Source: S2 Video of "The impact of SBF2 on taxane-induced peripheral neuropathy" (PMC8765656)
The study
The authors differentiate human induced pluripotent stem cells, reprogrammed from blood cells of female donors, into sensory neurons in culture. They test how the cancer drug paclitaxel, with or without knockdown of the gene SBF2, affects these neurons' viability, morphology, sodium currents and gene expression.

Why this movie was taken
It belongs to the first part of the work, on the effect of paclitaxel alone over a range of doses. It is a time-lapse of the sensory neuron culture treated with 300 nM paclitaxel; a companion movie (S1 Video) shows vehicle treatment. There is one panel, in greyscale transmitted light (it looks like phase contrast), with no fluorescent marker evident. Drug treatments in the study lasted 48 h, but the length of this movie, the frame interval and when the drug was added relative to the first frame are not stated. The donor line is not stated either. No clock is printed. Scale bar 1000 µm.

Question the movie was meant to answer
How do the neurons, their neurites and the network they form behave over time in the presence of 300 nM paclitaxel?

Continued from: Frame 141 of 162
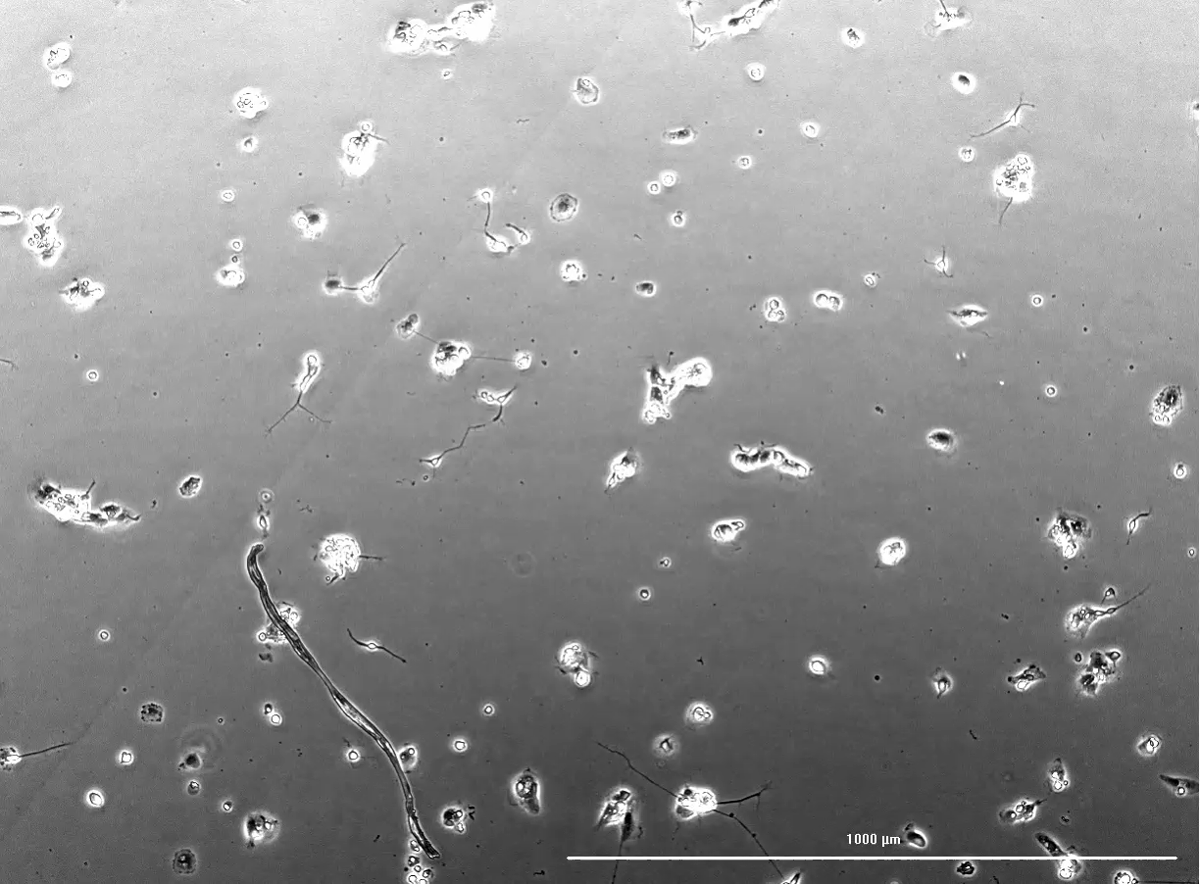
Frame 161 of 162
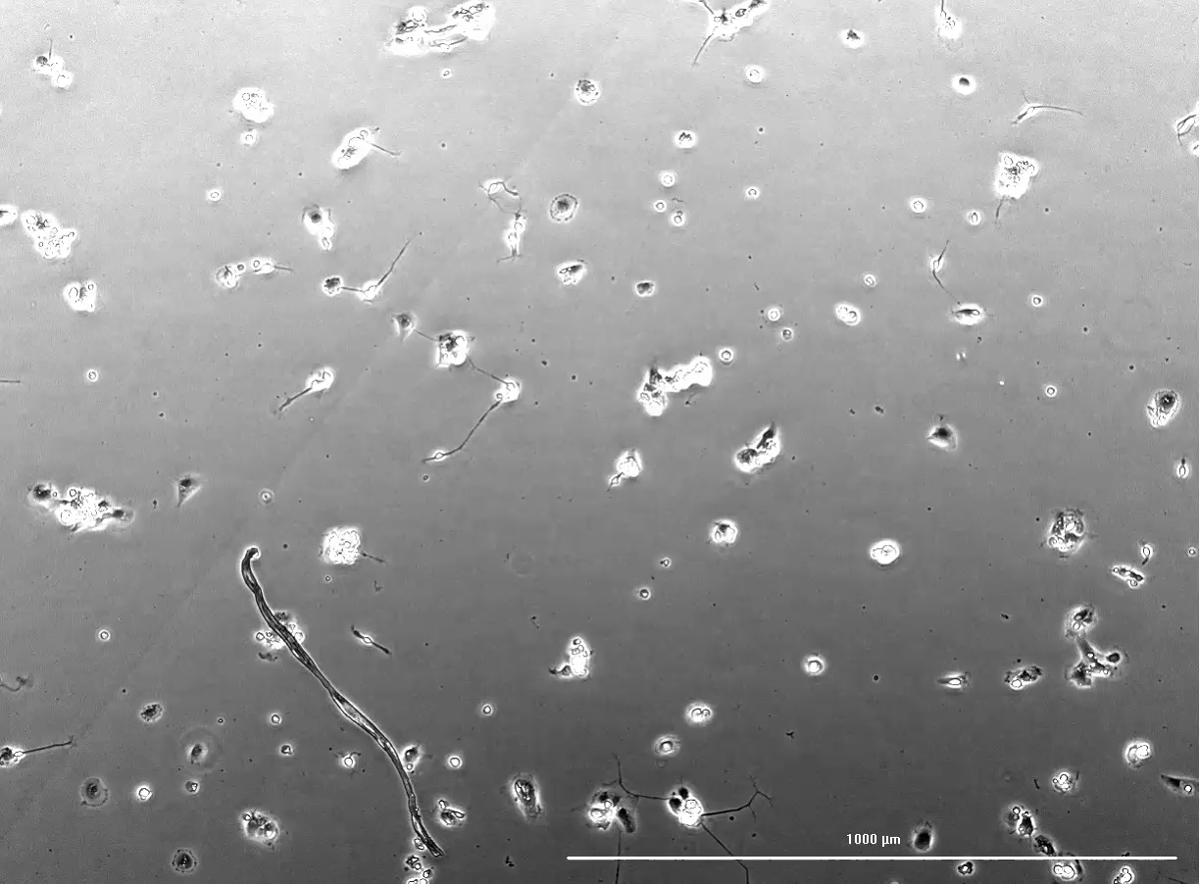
The neurons end the movie still rewiring, joining some partners while losing others. The side cell tethered to the central clump moves onto the upper body of the separated pair, and about midway the two fuse into one compact node. The crooked trailing process then pulls straight, leaving a taut chain of clump, node and lower soma. This slightly softens my last note: a new contact can carry tension without collapsing its partners together, at least so far. Near the lower centre, the star-shaped clump's long neurite bends onto the neighbouring clump, leaving a short free prong, and a small neuron at the right extends a process to the spindle-shaped cell below.

Against this, the forked pair and the round cell above it pack into one group, which withdraws one arm late, and the bipolar cell beside the fibre shortens. The lower-right clump loses its long process: a cell moves out along it, meets the small neighbour, and the two leave as a separate doublet. The fused clump right of centre compacts.

Growth cones and contractility thus remain active to the end. The persistent defect is stability. The vehicle culture ends with several times as many long neurites and spread, linked clumps, so paclitaxel is the likelier cause, though one field per condition cannot rule out weaker adhesion in this well.

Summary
Sensory neurons hold a network together by balancing adhesion, microtubule support and actomyosin tension. Growth cones use actin and dynamic microtubules to extend neurites, and paclitaxel suppresses that microtubule turnover. Times are in frames because the interval is not stated. The 162 frames hold 65 distinct images; if they span the 48 h treatment, images are about 45 min apart and frame 41 falls near 12 h.

At frame 1, small neuronal clumps and bipolar cells form a partial network of straight, apparently taut neurites. By frame 21 many long links have gone, and by frame 41 most hubs have rounded up, although many somata remain. Retraction or detachment appears more common than beading.

From about frames 41 to 81, collapse gives way to remodelling: two adjoining neurons that had drawn in all their neurites regrow them, one to about 120 µm, while other links slacken or break. From frames 81 to 121 these two slide apart along a shared process, a fork deepens, and clumps fuse. From frames 121 to 161, a star-shaped clump lengthens a neurite, and a taut three-part chain forms. Outgrowth continues to the end, but the original network never returns.

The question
In the stated presence of 300 nM paclitaxel, the network loses most long connections early (frames 1–41), and the cells become isolated or gather into compact clumps. Individual neurites are not frozen: they extend, fork, retract and make new contacts. The clearest failure is in keeping long links, while starting outgrowth still works.

The vehicle movie behaves differently. By the same automatic count, long neurite stretches go from about 30 to 10 to 5 with paclitaxel (frames 1, 21, 41) and from about 28 to 35 to 34 with vehicle; at frame 161 they number about 10 and 37. The vehicle clumps stay spread and linked. This supports an effect of paclitaxel and argues against a collapse common to all cultures. The counts are approximate, each condition has one field, and the time of drug addition is unknown, so weaker adhesion in this well is not excluded. Soma persistence does not prove viability, but it fits other work, in which 100 nM paclitaxel left human iPSC-derived sensory neurons about 89% viable at 48 h [PMC12921266]. Axonal blebbing was reported after 72 h at 100 nM [PMC12615653]; here retraction dominates instead.

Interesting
1. Collapse and regrowth have different timing. Most long links fail by frame 41, yet new processes lengthen afterwards. Established, loaded neurites may be more vulnerable than new ones, or the cells may partly adapt. I am confident of the sequence and of the contrast with vehicle, not of the mechanism. Image before and after adding drug in several wells, vary substrate coating, and track neurite lifetimes.

2. Full retraction is reversible. A bipolar neuron, probably with a second soma against it, becomes a smooth ball by about frame 13, sprouts again from about frame 41, shows two somata by frame 56, and ends with them about 70 µm apart by frame 101. Two neurons separating explains this better than a division. I am fairly confident, though single cells are unlabelled. Use a sparse membrane label and a live nuclear label to follow individual cells, and a viability dye to test which balls recover.

3. Tension seems to reshape branches and aggregates: a fork's arms come to leave the somata directly by frame 121, a stem is drawn out again by frame 141 as the somata pull onto a neighbour, and clumps fuse. Contractility is a moderately likely driver. Inhibit myosin II with blebbistatin, cut processes by laser to measure recoil, and image labelled microtubules and actin.

